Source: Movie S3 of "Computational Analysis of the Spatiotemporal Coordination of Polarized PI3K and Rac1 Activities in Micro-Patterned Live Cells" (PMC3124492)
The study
The authors film mouse embryonic fibroblasts (MEFs) confined to fibronectin strips on glass, with one end joined to a neighbouring cell (junction end) and the other free of cell contact (free end). They measure where fluorescent activity probes sit along the cell over time and how the free end moves.

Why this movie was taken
It is an inhibitor control for the PI3K probe. The serum-starved cell expresses PH-Akt-GFP, which binds PIP3, a product of active PI3K. Its fluorescence is in pseudo-colour (cold colours low, hot colours high) over the DIC (transmitted light) image; neighbouring cells without the probe appear grey. PDGF (50 ng/ml) is mixed uniformly into the medium at 0 min; the PI3K inhibitor LY294002 (LY, 10 µM) is added at about 120 min. Single panel, 40x objective, 95 frames; printed clock from -6.2 to 142.7 min. No scale bar visible in the supplied frames.

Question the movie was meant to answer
Do the probe's distribution along the cell and the position or shape of the free end change after PDGF, and then after LY, and if so when and where?

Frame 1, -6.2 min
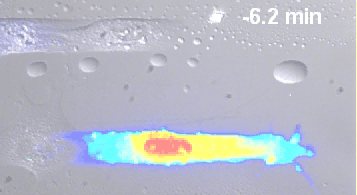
This mouse embryonic fibroblast is confined to a fibronectin strip, which leaves it two unlike ends: one meets a granular, unlabelled neighbour and the other is free to protrude. In fibroblasts generally, PDGF activates its receptor tyrosine kinases, which recruit class I PI3K to the plasma membrane. PI3K turns PIP2 into PIP3, which helps activate Rac and drive the branched actin assembly that pushes out lamellipodia. PH-Akt-GFP binds PIP3, so cytosolic probe moves to the membrane wherever PIP3 builds up. Uniform PDGF gives no directional cue, so any bias toward the free end must come from the cell's own polarity. LY294002 will then test whether that bias needs PI3K activity.

The serum-starved cell is still unstimulated. Its probe signal peaks in the cell body, probably over the thick region around the nucleus, and falls toward both ends. That pattern fits mostly unbound probe filling cell volume, since thicker regions give more signal, and need not mean PIP3 is high there. The free end is tapered, with a few narrow projections and no broad lamellipodium, as expected when Rac drive is low. One small brighter patch at its shoulder could be local PIP3, a ruffle or simply a thicker fold.

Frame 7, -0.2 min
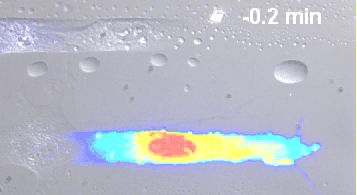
Even before PDGF, the free end is remodelling through small, local protrusions. Its narrow tip swells into a knob within the first two minutes, shrinks back, then extends again to finish slightly farther out. The side projections lose their thicker bases and leave thin strands, probably retraction fibres held by residual adhesions. Short-lived bursts of actin assembly that fail to spread along the edge would explain this, as expected in a starved cell with little sustained Rac drive.

The shoulder patch of PH-Akt-GFP fades, and by about -1 min an elongated one appears along the same margin, nearer the tip. This turnover argues against a permanent thick fold and favours a transient ruffle or brief PIP3 production, which this probe alone cannot separate. The main peak stays over the cell body, shifting only slightly toward the free end, as does the faint junction-side boundary, so the cell may be creeping forward. Any PDGF response must exceed this baseline activity.

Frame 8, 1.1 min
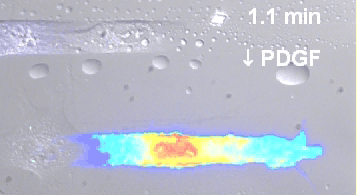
About a minute after PDGF, the free end is reshaping, but PIP3 is not yet clearly enriched there. The tapered tip becomes a blunt, wider finger and the side projection refills into a thick spike, while net advance is barely beyond the small shift of the whole field. This could be early Rac-driven actin assembly, though it resembles the pre-stimulus bursts.

PH-Akt-GFP falls over much of the cell: the cell-body peak shrinks and becomes uneven, the free end dims and its shoulder patch disappears. Some signal persists along the cell-body margins. In fibroblasts, PDGF can raise PIP3 within a minute or so, so probe may be leaving the cytosol for the membrane. A focus change during mixing could also explain the dimming.

Near the junction, the weak-signal zone widens while the outer edge stays nearly fixed, so probe loss or redistribution now fits better than my earlier suggestion of forward creep.

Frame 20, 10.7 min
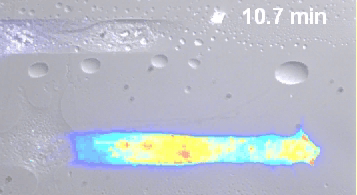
The free end now builds its own PH-Akt-GFP peak, the first persuasive sign of local PIP3 accumulation after uniform PDGF. Probe first becomes prominent in streaks along the cell-body margins (from about 2.1 min), then in scattered spots spreading toward the free end. By 9.7 to 10.7 min it concentrates behind and along the front, with the strongest patches at the edge. A dimmer zone separates this peak from the shrinking cell-body maximum, so a simple gradient of cell thickness explains it poorly, though ruffled, folded membrane could contribute. The moving spots may be dorsal ruffles or macropinosomes, both common after PDGF in fibroblasts.

The free end fills the gap between its finger and side spike, forming a broad wedge by 6.5 min, before the strong front signal. The tip makes no net advance, so the early response is reshaping, probably Rac-driven actin assembly along a wider edge. The junction half first keeps dimming, to about two-thirds of its pre-PDGF signal by 4.5 min, and by 10.7 min has done little more than recover, while signal at the free end has more than doubled. Probe leaving the cytosol before much PIP3 forms there would explain the dip, and the contrast fits front-biased PI3K signalling.

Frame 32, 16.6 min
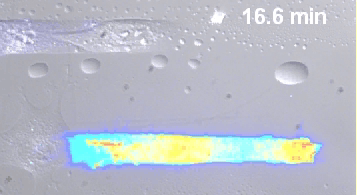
The free end sustains its PIP3 response but keeps rearranging it. PH-Akt-GFP sharpens into an arc along the front at about 11.7 min, which then breaks into patches that shift around behind the edge. Local PI3K activity rising and falling, or ruffles folding backward, would both explain this. The side spike is lost by 13.7 min and the front becomes blunt, with a small point reappearing at one corner, yet the tip makes almost no net advance. High PIP3 is therefore not enough here for steady protrusion.

The junction half also responds, later. Its weak zone brightens by about 13.7 min, a lengthwise streak lengthens and intensifies almost in place, and small bulges form along both margins, one with strong probe at its edge. These are probably lateral ruffles or protrusions; the streak could be a membrane fold. Meanwhile the cell-body hot spots fade. My earlier front-biased reading needs qualifying: the free end leads, but PI3K signalling is probably not confined there.

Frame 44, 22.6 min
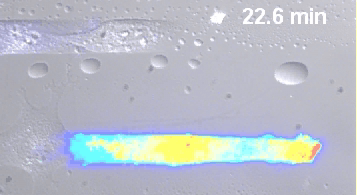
The free end keeps up its PIP3 response and repeatedly extends and withdraws, without gaining ground. PH-Akt-GFP forms an arc inside a rounded nose at 17.6 min, and a finger extends by 18.6 min, when the strongest probe sits at its shoulders. The finger is gone by 19.6 min; a small point follows, then at 22.1 min a weakly labelled spike reaches at least as far as the earlier finger. Half a minute later the front is slanted, with an intense probe band along its very edge. The arc before the finger fits PIP3 helping to trigger actin assembly, but the later spike extends before the band appears, so the order is not fixed. Withdrawal within about a minute suggests that new protrusions fail to adhere firmly or are pulled back by myosin. The final band could be concentrated PIP3 or an upturned ruffle.

The junction half only partly quietens: its streak loses its strongest signal and its lower-margin bulge flattens, but overall it eases by no more than about a fifth and stays well above its pre-PDGF level. The cell-body peak remains broad, probably partly unbound probe in thick cytoplasm. Front bias therefore still shows as an earlier and stronger response, with the hottest patches lasting only at the free end.

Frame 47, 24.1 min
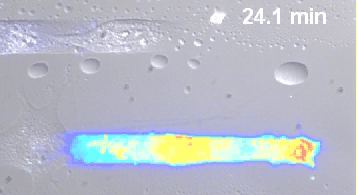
The free end appears to turn its edge-bound PIP3 signal inward, probably by folding a ruffle back over the cell. The intense PH-Akt-GFP band at the very front shifts by 23.6 min into an arc set behind a rounded edge, with patches farther back. By 24.1 min a small ring lies behind the front, with a separate streak beside it. This sequence favours an upturned ruffle for the earlier band over PIP3 in a flat edge. The ring resembles a circular dorsal ruffle or macropinocytic cup, in which PIP3 is known to concentrate, but one frame cannot show closure or uptake.

The edge itself remains unstable: a shoulder spike appears at 23.1 min and is gone half a minute later, then two corners project around a notch. One corner carries little probe, probably because it is thin, and the tip gains no ground. The cell body and junction half change little, so the rapid PIP3 turnover remains concentrated at the free end.

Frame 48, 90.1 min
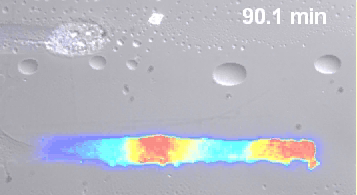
The fibroblast has turned its unstable PDGF response into real migration. Nearby debris has shifted because the field was recentred. Measured against that debris, the free end has advanced by about a quarter of the cell's former length, while the cell body and junction end have followed by roughly half to two-thirds as much, so the cell has lengthened slightly. My view that high PIP3 did not yield steady protrusion therefore held only for the early minutes, though the path between these two times is unseen.

The unlabelled neighbour has moved too: its leading sheet now tapers along the strip to meet the fibroblast's tail, at a point farther forward than the old contact. The two cells therefore still touch, or have touched again, and the neighbour has probably followed or been drawn along.

PH-Akt-GFP now fills a broad, strong zone behind the blunt front, including a small corner projection, while the junction half has faded to a weak tail. Sustained PI3K signalling probably supports Rac-driven actin assembly at the front, although thickness and ruffling could add signal. The cell-body peak is also stronger, probably partly from thicker cytoplasm. LY, not yet added, will test whether PI3K maintains this polarity.

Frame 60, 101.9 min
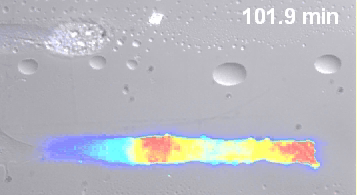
The free end has stopped gaining ground: over nearly 12 minutes its front stays about level with the nearby debris, so migration is episodic even while the front's PIP3 signal stays high. Protrusion moves around the edge. A rounded nose at 91.9 min gives way to a labelled knob at the lower corner at 94.9 min, which is gone a minute later when the upper corner flares instead; the lower corner projects again by 97.9 min and at the end. Short-lived actin assembly competing between corners, with weak adhesion or myosin pulling losers back, would explain this. Fibroblasts on square fibronectin islands also protrude mainly from their corners after PDGF (PMC3237434).

PH-Akt-GFP also redistributes. From about 96 min, the dim zone between cell body and front brightens, first along one margin, and has largely filled by 101.9 min. The strongest front zone varies from frame to frame without a lasting loss, so probe released from the front is not an obvious source. PIP3 may be spreading rearward, but cytoplasm moving forward and thickening this region fits equally well. The front-to-tail bias persists, giving LY a polarised cell to test.

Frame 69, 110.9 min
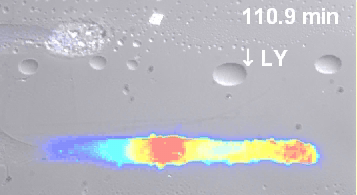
The free end's PIP3 signal is weakening before LY could explain it. Its strong PH-Akt-GFP zone contracts by 106.9 min, while the cell-body peak becomes denser, extends forward and nearly spans the strip. Falling PI3K activity or faster PIP3 breakdown at the front could return probe to the cytosol, where thick regions look brighter. Thickening or forward movement of the cell body would also strengthen that peak.

The cell body also sends out a side protrusion at 106.9 min, which narrows to a knobbed stalk a minute later and is almost gone by 108.9 min. It probably reached beyond the fibronectin and could not adhere. The free end loses its corner and ends as a rounded nose without net advance.

The LY label first appears here at 110.9 min, earlier than the stated 120. The front signal is now patchier, but this continues the earlier decline and the nose resembles the one at 91.9 min, so neither yet shows a drug effect.

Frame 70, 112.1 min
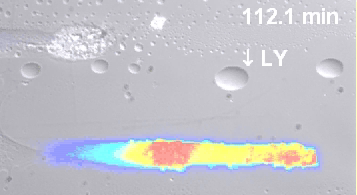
About a minute after the LY label appears, the fibroblast is shifting PH-Akt-GFP toward a more even, cytosol-like distribution, as expected if PI3K inhibition lets existing phosphatases deplete PIP3 and release the probe. Signal rises in the dim zone between cell body and front, the cell-body peak broadens toward the free end, and the middle level reaches farther into the junction half. The free end keeps strong PIP3-like patches, but they are more fragmented and scattered farther back.

A drug effect is plausible but unproven. The central zone had already filled once before LY, at 101.9 min, and the field shifts in this interval, so a focus change during mixing could also brighten the cell.

The rounded nose becomes a squarer, blunt end, level with or very slightly behind its former position relative to nearby debris. That is within earlier edge fluctuations, so the front has not clearly collapsed or retracted.

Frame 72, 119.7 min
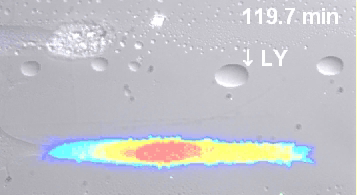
The free end has lost its local PIP3 enrichment, now the strongest evidence that PI3K activity maintains it. PH-Akt-GFP still marks scattered patches and a spot at the edge at 113.1 min. By 119.7 min all are gone, and signal falls off smoothly toward a dim tip. The loss occurs somewhere in the unseen 6.6 minutes between.

Meanwhile the junction half brightens and the cell-body peak becomes a smooth oval, much like the starved cell. Phosphatases probably consumed the remaining PIP3, freeing probe to fill the cytosol in proportion to thickness. Opposite changes at the two ends make the uniform focus change I considered earlier a poor sole explanation, although the pre-LY decline may have contributed.

The front frays into two thin, weakly labelled points around a notch. The brighter region behind them pulls back clearly, but the outermost tip only slightly. Protrusive actin assembly is probably failing while residual adhesions hold the corners. The cell has not collapsed, so its elongated shape outlasts the PIP3 polarity.

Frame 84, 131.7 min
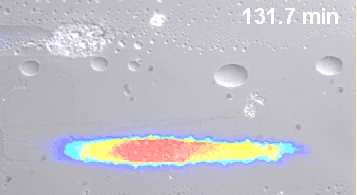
With PI3K inhibited, the fibroblast shortens from both ends, and at the rear it parts from its neighbour. At 121.7 min the neighbour has narrowed to a thin process still reaching the labelled tail, which is beginning to draw in. By 122.7 min that process has gone from the gap, leaving only faint thin strands, probably retraction fibres. The tail meanwhile blunts and withdraws by about 5% of the cell's length between 120.7 and 125.7 min, then largely holds its place. Withdrawal of both partners within about a minute fits rupture of a stretched contact under myosin tension. LY reaches both cells, so either could have pulled free.

The free end retreats more gradually, by about 6% of the cell's length, its two corners giving way to one narrow, dim point. Protrusion probably no longer offsets contraction, and the adhesions I suggested were holding the corners were only temporary.

The PH-Akt-GFP peak over the cell body expands mainly toward the junction, probably as cytoplasm gathers and thickens there. Small spots come and go near both ends, perhaps membrane folds, vesicles or residual PIP3, but the broad front enrichment does not return. The LY response is therefore sustained so far, though this single cell cannot separate drug-driven shortening from spontaneous loss of the contact.

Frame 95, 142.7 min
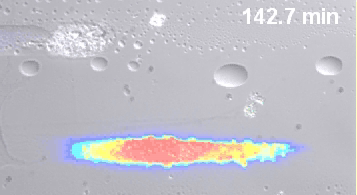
The fibroblast settles into a shorter, tapered shape without rebuilding its PIP3-rich front. The free end stays narrow and dim, flickering around nearly the same place, so its earlier retreat has largely stopped. The junction end fluctuates until about 138.7 min, then draws in slightly, probably through residual myosin contraction. The neighbour meanwhile pushes a rounded edge back along the strip behind it, but a clear gap remains at 142.7 min, so the contact is not visibly re-formed and the fibroblast now has two free ends.

Small PH-Akt-GFP patches appear behind the free end, briefly at 135.7 min and more persistently from about 138.7 min. By 142.7 min they join the cell-body peak into an uneven zone reaching forward, with a small labelled bump on one margin. Shifting cytoplasm, membrane folds or vesicles could explain this, and so could weak residual PIP3 production if inhibition is incomplete. The tip itself dims slightly, arguing against renewed leading-edge signalling.

Overall, the free end gained PIP3 within about 10 minutes of PDGF, reshaped first and advanced later. After LY, it lost that enrichment and then withdrew. This supports PI3K maintaining front polarity, although the pre-LY weakening and single cell limit causal certainty.

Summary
PDGF probably activates PI3K throughout this fibroblast, but the cell's own polarity sustains the strongest PIP3 signal at its free end. Before stimulation (-6.2 min), PH-Akt-GFP mostly follows cell thickness and the free end makes only brief protrusions. After uniform PDGF, probe appears along the cell-body margins (from 2.1 min), the front widens (by 6.5 min) and a separate front peak forms (9.7 to 10.7 min). The junction half dims at first, brightens later and less, and is still above its starting level at 24.1 min. Through 24.1 min the front ruffles and reshapes without net advance. By 90.1 min it has advanced about a quarter of the cell's original length, PIP3-like signal is strong behind it, and the neighbour has followed, still touching the now faint tail.

The front then stalls and its signal weakens before LY (labelled from 110.9 min). By 119.7 min the enrichment is gone, probably because phosphatases deplete PIP3 and probe returns to the cytosol. The cell then shortens from both ends, parting from its neighbour at 121.7 to 122.7 min, but keeps much of its earlier advance. It finishes tapered, its probe centred on the cell body.

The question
Yes, both change, but the movie only partly establishes cause. After PDGF, probe accumulates at the free end by 10.7 min; the front reshapes within minutes, but net advance is seen only at 90.1 min, after a gap from 24.1 min. After LY, patches persist at 112.1 to 113.1 min, then front signal is back at its pre-PDGF level by 119.7 min. The free end narrows and retreats by 131.7 min, with no recovery of the broad front peak by 142.7 min. In the study's PDGF-only cell (Movie S1), the hottest front patches also fade by about 36.5 to 39.5 min, but broad front signal stays more than twice its starting level and the tip still advances. The pre-LY weakening here resembles that fading; the complete loss after LY does not. This supports PI3K-dependent polarity. The limits are one treated cell, no vehicle control, thickness effects on the probe, a broken neighbour contact, and an LY label about nine minutes earlier than the stated addition.

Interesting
1. PIP3 enrichment precedes net advance. Actin assembly may start before adhesions can stabilise protrusions, or ruffling may waste it. Fibroblasts on fibronectin islands likewise ruffle at 5 to 10 min after PDGF, before corner lamellipodia at 30 min (PMC3237434). The early stall is clear; its cause is a guess. Imaging paxillin and actin with the probe across the missing interval would test this.

2. An edge band becomes a rearward arc, then a ring (22.6 to 24.1 min). An upturned ruffle may fold back into a macropinocytic cup; embryonic fibroblasts bordered by non-adhesive surface do fold protrusions back over themselves (PMC3237434). Confidence is moderate for folding and low for uptake. Fast z-stacks with fluorescent dextran and a membrane marker would distinguish folded membrane from PIP3 and reveal uptake.

3. The neighbour follows the migrating tail, then lets go. It is in contact from 90.1 min, narrows to a thin process by 121.7 min and is gone from the gap at 122.7 min as the tail withdraws; by 142.7 min its edge has returned only part of the way. The separation is fairly certain. Whether LY weakened the contact, stopped the neighbour's protrusion, or merely coincided is not. Labelled cadherin and adhesions, with vehicle controls and myosin inhibition, would separate these.

